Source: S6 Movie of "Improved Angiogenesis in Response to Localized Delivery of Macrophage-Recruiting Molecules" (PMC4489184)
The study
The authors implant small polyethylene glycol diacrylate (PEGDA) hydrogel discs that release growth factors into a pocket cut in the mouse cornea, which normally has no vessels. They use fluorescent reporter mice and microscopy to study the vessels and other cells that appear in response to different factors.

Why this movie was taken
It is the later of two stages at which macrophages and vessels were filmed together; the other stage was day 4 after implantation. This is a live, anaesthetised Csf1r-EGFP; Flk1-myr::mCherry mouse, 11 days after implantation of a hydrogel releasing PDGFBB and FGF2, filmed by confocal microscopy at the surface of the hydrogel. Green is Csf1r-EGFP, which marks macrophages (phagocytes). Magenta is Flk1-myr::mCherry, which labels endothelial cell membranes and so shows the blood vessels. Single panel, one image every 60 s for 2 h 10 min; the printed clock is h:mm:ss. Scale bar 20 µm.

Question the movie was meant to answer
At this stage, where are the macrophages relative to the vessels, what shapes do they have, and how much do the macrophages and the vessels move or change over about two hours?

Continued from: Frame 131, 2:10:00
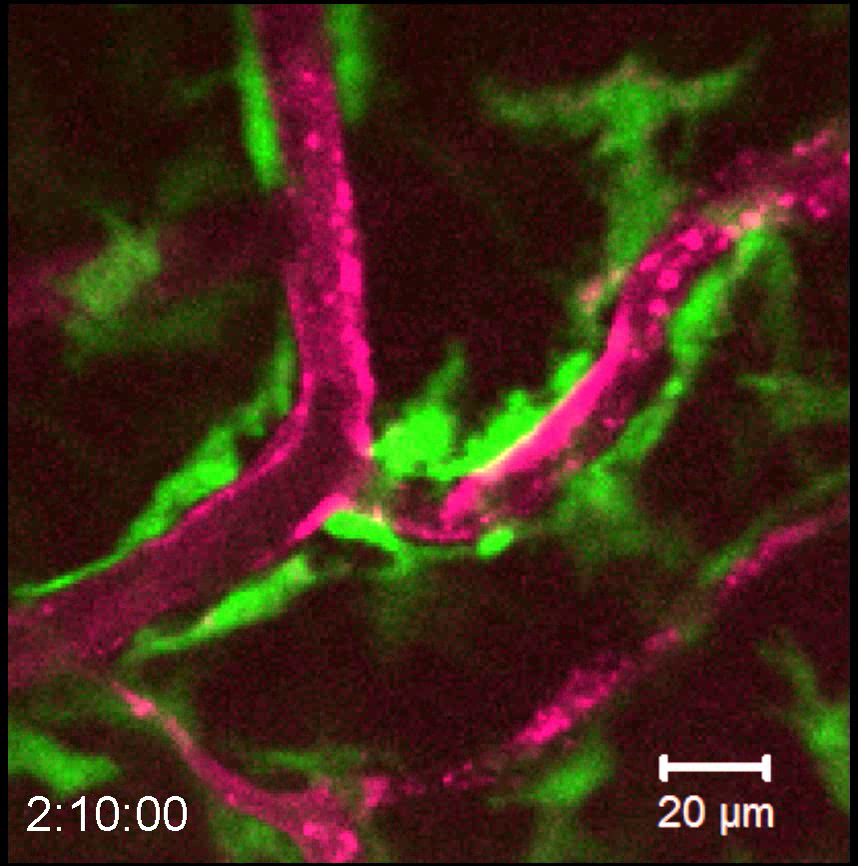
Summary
Growth factors from the implant have vascularised this cornea, and by day 11 the endothelium forms a branched, lumen-bearing network with a thin, beaded strand nearby. Csf1r-EGFP macrophages lie along the outer vessel walls and in the crook of the junction, and they keep these places for 2 h 10 min while extending and retracting arms. The clearest example is the cell beneath the narrower branch. It withdraws an arm of about 35 µm to a 6 µm stump by 0:50, regrows it from 0:51, and brings it near the strand around 1:12. It stays there until about 1:32, then withdraws to a stub by 1:52 and a knob by 2:02. Its neighbour appears to pass a fine arm across the same strand from the first minutes, withdraws it by about 1:17, and reaches the strand again about 14 µm farther along between about 1:48 and 2:08. Between 1:44 and 2:10, the cells on the opposite side of that branch raise knobs and short arms. Probably, local actin assembly and actomyosin contraction move the arms while adhesion holds the bodies. The endothelium shows no sprouting, confirmed fusion or lasting calibre change.

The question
Most macrophages sit against the vessels, elongated along the wall or plump at the junction; a stellate cell reaches into the matrix. Their bodies barely move once whole-field drift is discounted (compare 0:00, 1:04 and 2:10), but arms change by tens of micrometres within tens of minutes (0:00, 0:50, 1:38, 2:10), and the junction cell changes outline within minutes while its surroundings stay sharp. One rounded cell enters at about 1:18, then pushes and withdraws a lobe with little net advance. The vessels keep their junction and calibre; only the strand's bright end shifts, by about 7 µm, and then partly back. The movie answers clearly for this field, but only partly for the stage: it shows one animal and apparently one optical plane, where focus may mimic some faint changes. It cannot by itself show how day 4 differs; the study's day-4 movie shows pointed sprout tips, one met by a macrophage arm, which are absent here.

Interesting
1. Two neighbouring macrophages each reach the same strand twice, withdrawing in between. The strand may attract sampling, or its position may be coincidental. Extension and retraction are well supported; contact and targeting are not. Fast z-stacks with a membrane marker, then laser ablation of the strand, would test this.

2. The strand stays thin and partly beaded, without a clear lumen, and its bright end recedes about 7 µm from the main vessel between about 0:34 and 1:28, with a faint thread visible between them later. Corneal vessels can be pruned by lumen condensation and endothelial retraction (PMC6045577), but an immature connection, tissue strain or a vessel grazed by the focal plane would also fit, and the end later moves partly back. My confidence in regression is low. Perfused dextran, collagen IV staining for empty basement-membrane sleeves, and imaging over days would distinguish these.

3. The stellate macrophage carries pale patches where Csf1r-EGFP and Flk1-mCherry signals overlap, visible at 0:00 and still present at 2:10. They could be engulfed endothelial membrane, autofluorescent lysosomes or endothelium above or below. The overlap is fairly clear; uptake is a guess. Single-reporter controls, z-stacks and lysosomal staining would test it.

